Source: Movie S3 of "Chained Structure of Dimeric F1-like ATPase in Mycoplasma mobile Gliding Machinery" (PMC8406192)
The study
The authors isolate protein complexes from the internal structure of the gliding machinery of M. mobile (gli521 P476R mutant strain, which glides normally) and examine their shape by negative-staining electron microscopy and high-speed atomic force microscopy (HS-AFM). The internal structure was already known to contain homologs of F1-ATPase α and β subunits.

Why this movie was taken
It is part of the description of single isolated complexes in liquid. A purified complex lies on mica in buffer (20 mM Tris-HCl pH 7.5, 50 mM KCl, 2 mM MgCl2; no ATP listed) at 24 to 27°C and is scanned repeatedly by a fine tip. There are no cells and no fluorescent labels; colour reports height above the surface, brighter meaning higher. Red triangles indicate what the authors call peaks. Single panel, field 70 by 70 nm, 56 by 56 scan pixels (1.25 nm each), 10 frames per second, played at 10 frames per second; the printed clock runs from 0.0 to 8.0 s. No scale bar is visible in the frames checked.

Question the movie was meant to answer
How do the surface shape and height of a single complex, including the marked peaks, behave over time during scanning?

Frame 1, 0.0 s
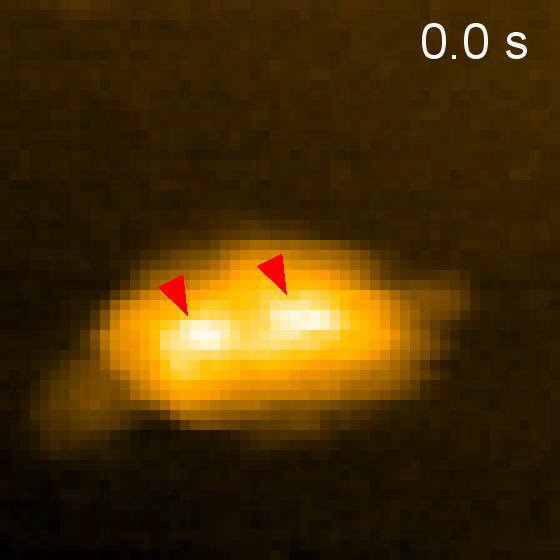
*Mycoplasma mobile* glides on surface legs that catch, pull and release sialylated sugars on its host. Other work shows that ATP powers this movement, and that beneath the membrane lies an internal structure containing homologs of the F1-ATPase α and β subunits. In a true F1, α and β alternate in a hexameric ring about 10 nm across whose catalytic sites change shape as they bind and hydrolyse ATP. The internal complexes are thought to use similar chemistry to drive the legs, though how the force crosses the membrane is unsettled.

Here one complex has been taken out of that machinery and rests on mica. With no membrane, legs or listed ATP, the movie probes its architecture and stability rather than its working cycle.

At the start the complex is a single elongated body, roughly 40 by 20 nm including broadening by the tip. It carries two marked peaks about 13 nm apart, joined by a slightly lower saddle, so the two high domains belong to one assembly. That spacing would suit two F1-like units side by side, but the height map cannot identify subunits. Low extensions at both ends may be flexible or partly detached protein. One frame cannot tell whether the peaks move.

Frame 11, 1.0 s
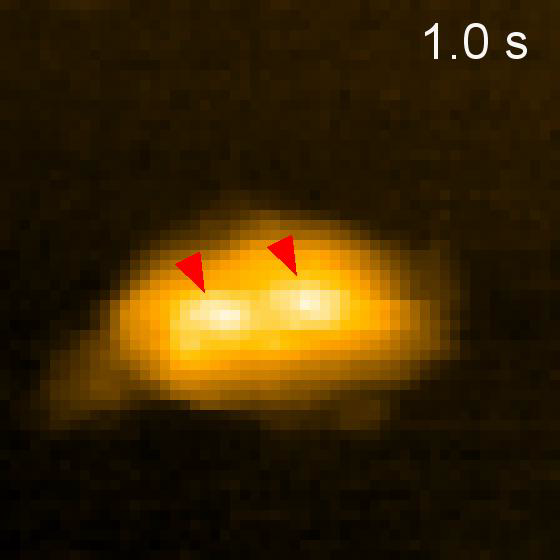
The complex holds together as one two-domain assembly for this first second, while its surface fluctuates. Both peaks persist in every scan with the saddle between them, so over this interval the paired domains keep their shape under the tip. Their highest points wander: the spacing varies between about 10 and 13 nm without a steady trend, only a pixel or two. Thermal flexing of the domains could do this, but so could tip noise, so it is not evidence of an ATP-driven stroke. The brief split in one peak at 0.3 s has healed by 0.4 s and is probably a scan-line disturbance.

The whole body shifts about 2 nm with its peaks, which fits stage drift or slight sliding on mica better than a shape change. The low protein at the margins is less constrained: one tail stays attached, the opposite end flickers, and a low bulge along one long side becomes more distinct from about 0.7 s. This supports flexible or loosely held peripheral parts around a firmer core, although pushing by the tip could contribute. Loosely adsorbed material already lies around the intact complex: a faint low spot sits at the field edge in the first scans, and short streaks cross the mica at 0.4 and 0.5 s.

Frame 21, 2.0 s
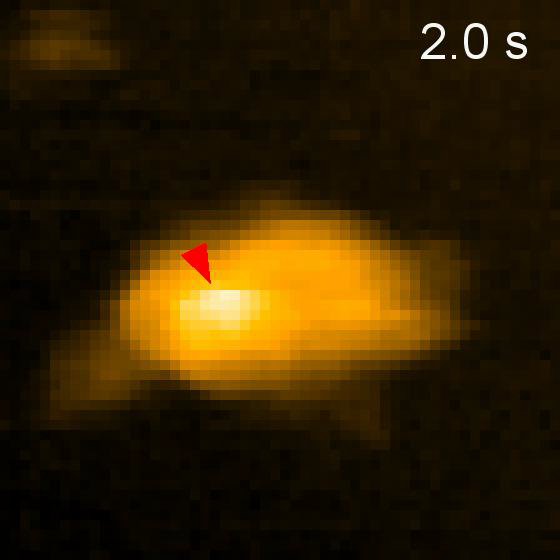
The complex loses one of its two high domains. Both are present at 1.3 s. In the 1.4 s scan one strip of the domain farther from the tail is still high while the rest has already dropped, with a streak running off along the scan line, so it gives way within about 0.1 s, probably as the tip crosses it. By 1.5 s it is a broad shoulder, about 30% lower above the mica if the height scale is linear, and it stays down through 2.0 s. The neighbouring peak keeps its place and shape, so a blunted tip is unlikely and the two domains can fail independently. The base keeps nearly its full outline, so only an upper part was lost or collapsed.

Streaks cross the mica at 1.3 and 1.4 s, and a separate low particle appears there within the 1.4 s scan and wanders afterwards. The timing suits a piece shed from the complex and diffusing on the mica. But its apparent bulk is well below that of the missing part, and loose material lay on the mica before the loss, so it may be unrelated, and collapse in place remains possible. Known work shows that a fast-scanning tip can break even streptavidin-biotin bonds [PMC7496922], so tip force is a plausible cause; nothing shows reversible, ATP-driven motion.

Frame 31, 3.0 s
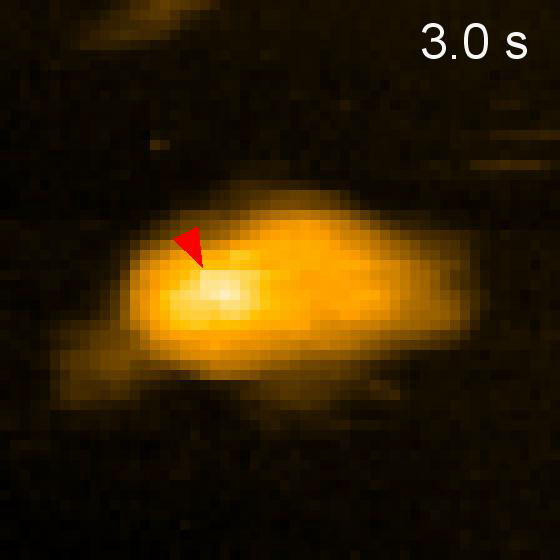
The damaged complex settles into a one-peak state and holds it for the whole second. The lost domain does not return: its half remains a broad, lower plateau, while the neighbouring peak keeps its height and place apart from wandering by a pixel or two. The loss therefore looks irreversible on this timescale, favouring detachment or collapse over a conformational switch, and the remaining domain does not need its partner to stay folded and anchored. Peak, base and tail shift together by about 2 nm, again probably drift or sliding.

Peripheral protein is far more mobile than this core. The low flap along one long side changes outline from frame to frame, and the forked end opposite the tail becomes smoother from about 2.5 s, perhaps as loose segments rearrange. The separate particle moves roughly 10 nm by 2.2 s, then wanders without clear direction, as expected for a weakly adsorbed molecule. It does not rejoin the complex, and its origin remains unproven.

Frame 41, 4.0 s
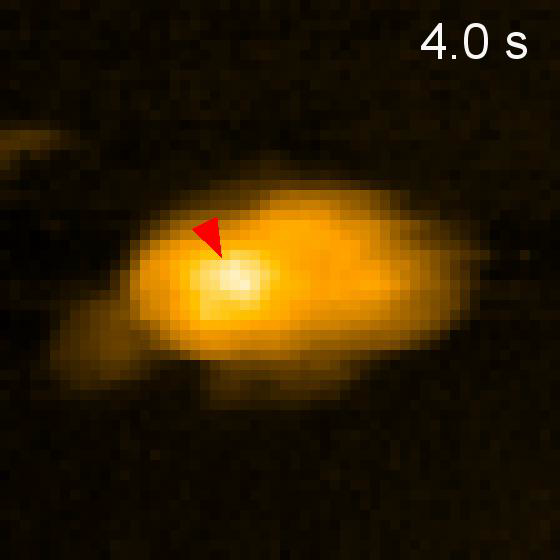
The remaining high domain stays folded and attached for another second, while the half that lost its peak remains a lower plateau, so the collapse or loss near 1.4 s still looks permanent. The peak ends slightly more compact and about 1 nm nearer the plateau, while the ends of the body barely move. That could be the domain tilting or relaxing against its damaged neighbour, but it is only about one scan pixel, within the earlier wander. The slight sideways shift shared by peak, tail and lower body margin again fits drift.

Loosely held protein rearranges around this core: the low flap spreads toward the tail side, and the end opposite the tail frays before looking rounder at 4.0 s. The separate particle travels farther, reaching the field edge by 3.3 s and lingering there. At 3.4 s a second low spot lies at another edge at the same time, and brief streaks cross the mica beyond the far end until about 3.3 s. More than one weakly adsorbed molecule is therefore probably present, so neither the particle's origin nor its identity from scan to scan is certain.

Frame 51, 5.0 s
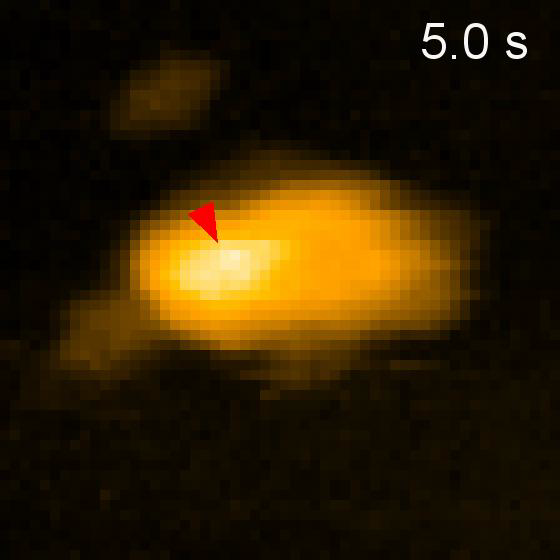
The core of the complex stays in its one-peak state while weakly held protein around it becomes more mobile. The half that lost its domain remains a lower plateau, now for more than 3 s. The surviving peak keeps its height, but its high region lengthens along the body from about 12 nm to 14 nm at 4.9 s and 15 nm at 5.0 s. The domain may be flexing or tilting; growth over two successive scans makes a single disturbed line less likely, though it is only two or three scan pixels. Peak, tail and lower margin again shift together by 1 to 2 nm.

The low flap changes more clearly: a small island lies just beyond it from 4.6 to 4.9 s, accompanied at times by streaks, then is gone at 5.0 s while low protein still borders the body. Its repeated appearance beside the flap fits a tethered segment swinging out, though a loose fragment lingering there is possible.

The separate particle, assuming it is the same molecule, moves about 17 nm from the field edge between 4.3 and 4.5 s, then lingers near the complex while changing shape. This intermittent motion suggests transient sticking to mica; it shows no binding to the complex.

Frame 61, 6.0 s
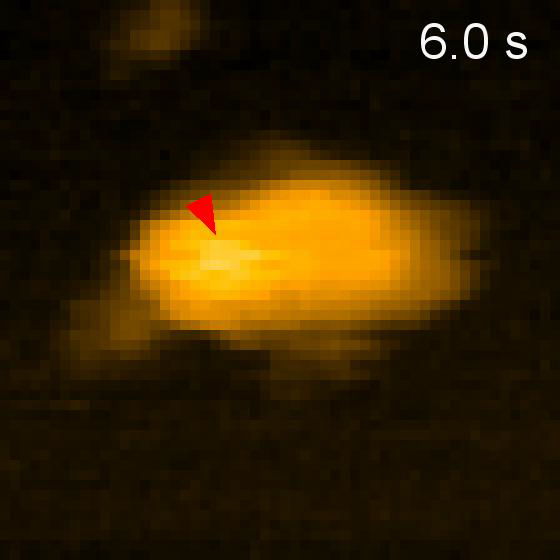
The surviving high domain keeps its height until the end of this interval, then dips. Its top stays about 14 nm long to 5.3 s and is back to 12 to 13 nm from 5.4 s, so the elongation around 5.0 s was a slow, reversible change of a few tenths of a second and did not mark lasting loosening. At 6.0 s the marked peak loses about a third of its rise above the plateau and becomes smaller and ragged along the scan lines, while the plateau beside it keeps its height and the body nearly its full outline. The change is therefore local to this domain, which may be deforming, collapsing or shedding material. Jagged body ends on a scan line crossing the peak show that the tip disturbed this frame, though the lowering spans several lines. One frame cannot separate brief deformation from permanent loss.

The tail stays attached and the low flap keeps changing outline; an island beyond it returns at 5.1 and 5.9 s close to where it lay before. That recurrence favours a segment still tethered to the body over a passing fragment. The separate particle moves away toward the field edge by 5.5 s and lingers there, again showing no binding to the complex.

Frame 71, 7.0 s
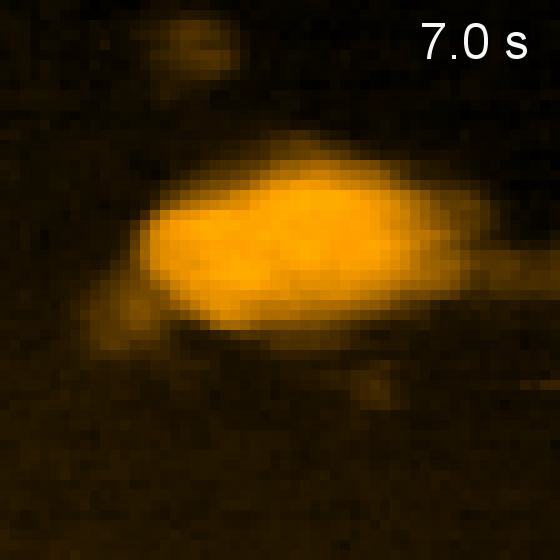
The complex loses its second high domain, leaving a flat body at roughly the plateau height. The drop at 6.0 s was brief: the domain is back at full height in the next scan, at 6.1 s, and holds it through 6.8 s. Tip disturbance or a short-lived deformation could explain that dip. At 6.8 s the top becomes more oblique and streaks cross the body and the mica beyond the far end; by 6.9 s no peak remains, so the loss takes no more than about one scan, and the body is still flat at 7.0 s.

The step is close to that of the first domain, nearly 30% of the height above the mica. The rest of the body keeps its outline and the tail stays attached, so the loss again affects an upper part. The two domains failed separately, about 5.5 s apart, which suggests two similar units sharing one assembly.

At 6.9 and 7.0 s low material reaches from the end opposite the tail to the field edge. It appears together with the loss and is probably a shed or unravelled piece, favouring detachment over collapse in place, perhaps helped by tip force. The small island beyond the shrunken flap had already come and gone there at 6.1 s, so it need not be new debris. Permanence still needs later frames.

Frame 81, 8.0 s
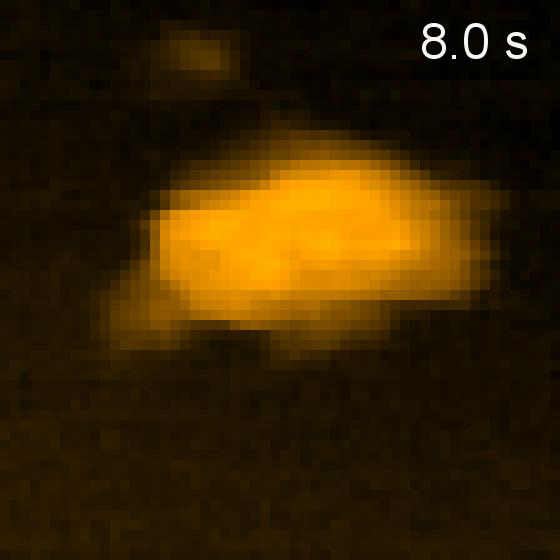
The complex stays flat for this whole second, so the loss of its second high domain now looks lasting, unlike the dip at 6.0 s, which recovered within 0.1 s. The low material beyond the end opposite the tail is nearly absent at 7.1 s, lies apart from the body across a gap at 7.2 s and is gone by 7.3 s. Streaks are prominent on the mica at 7.1 and 7.2 s and mostly faded by 7.7 s. This sequence fits detached, weakly adsorbed protein diffusing away, though partial collapse in place or unrelated material remains possible.

The base remains cohesive and anchored, with its tail attached and its top varying only slightly. The low flap still extends and retracts between frames, consistent with a flexible segment tethered to the body. The separate particle stays nearly in place, probably stuck to mica.

Over the movie, then, the complex behaves as a durable lower body carrying two less secure upper domains, lost independently. No ATP was listed, but purified complexes can keep bound ATP and ADP [PMC11864180], so this does not prove a nucleotide-free state. Their maximum turnover, about 0.18 per second per β subunit with ATP supplied [PMC11864180], is far too slow for repeated strokes to explain changes within 0.1 s. The irreversible losses reveal mechanical fragility, probably under the tip, rather than a gliding stroke.

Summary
In *M. mobile*, ATP powers surface legs that pull the cell along sialylated sugars. Later cryo-EM of the complex isolated from this same mutant shows a twin motor, about 35 by 25 by 15 nm, with two F1-like hexamers bridged side by side [PMC11864180]. This movie shows one isolated complex on mica, without membrane, legs or listed ATP. At 0.0 s it is a body of roughly 40 by 20 nm, including tip broadening, with two high domains about 13 nm apart, probably those two hexamers. The domain farther from the tail gives way during the 1.4 s scan and never returns. Its partner persists, dips at 6.0 s, recovers by 6.1 s and is gone at 6.9 s. From then to 8.0 s a flat, cohesive body remains. The tail stays attached, the low flap changes shape repeatedly, and a separate particle wanders without rejoining. The whole complex also moves about 12 nm in a steady direction, probably by drift. The losses suggest fragility, probably aided by tip contact, rather than a working stroke.

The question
The movie answers this partly. For this complex, relative shape and height are clear: two peaks at 0.0 to 1.3 s, one from 1.5 s, none from 6.9 to 8.0 s. While present, each peak holds its place within a pixel or two once shared drift is allowed for, apart from disturbances at 0.3, 4.9 to 5.3 and 6.0 s. Each loss takes about one scan and removes roughly 30% of the local height above mica, if the height scale is linear, while the body keeps most of its outline. Absolute heights cannot be read. Two other complexes in the same study kept both peaks, about 9 to 12 nm apart, through 2 s of scanning at this rate, so stepwise loss is not general at that timescale. The frames cannot separate detachment from collapse or identify the subunits, and nothing here tests ATP-driven change.

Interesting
1. The peaks vanish separately, about 5.5 s apart, in steps of similar height. That suits the known pair of hexamers, but a step of under a third of the height suggests that only the upper part of each is lost or flattened. I am confident of the sequence, moderately of the modular reading. Loss times across many complexes at different tip forces, plus tagged subunits, would test it.

2. The second domain dips at 6.0 s and recovers within 0.1 s, less than a second before its loss. This could be reversible deformation before failure, but scan-line disturbance makes my confidence low. An ATP cycle is unlikely: maximum turnover is about 0.18 per second per β subunit, although bound nucleotide survives purification [PMC11864180]. Faster, gentler scanning with ATP, a nonhydrolysable analogue and no nucleotide would test it.

3. The tail stays attached although both peaks are lost, while the flap extends and retracts and an island repeatedly returns beside it. Another intact complex from the same study also has shifting low protrusions, so this motion need not be damage. Phosphoglycerate kinase, which protrudes flexibly from the twin motor's sides, is a candidate for the flap, and the GliD linker at its ends for the tail [PMC11864180]. The match is a guess. Tagging or removing each protein and imaging again could test it.

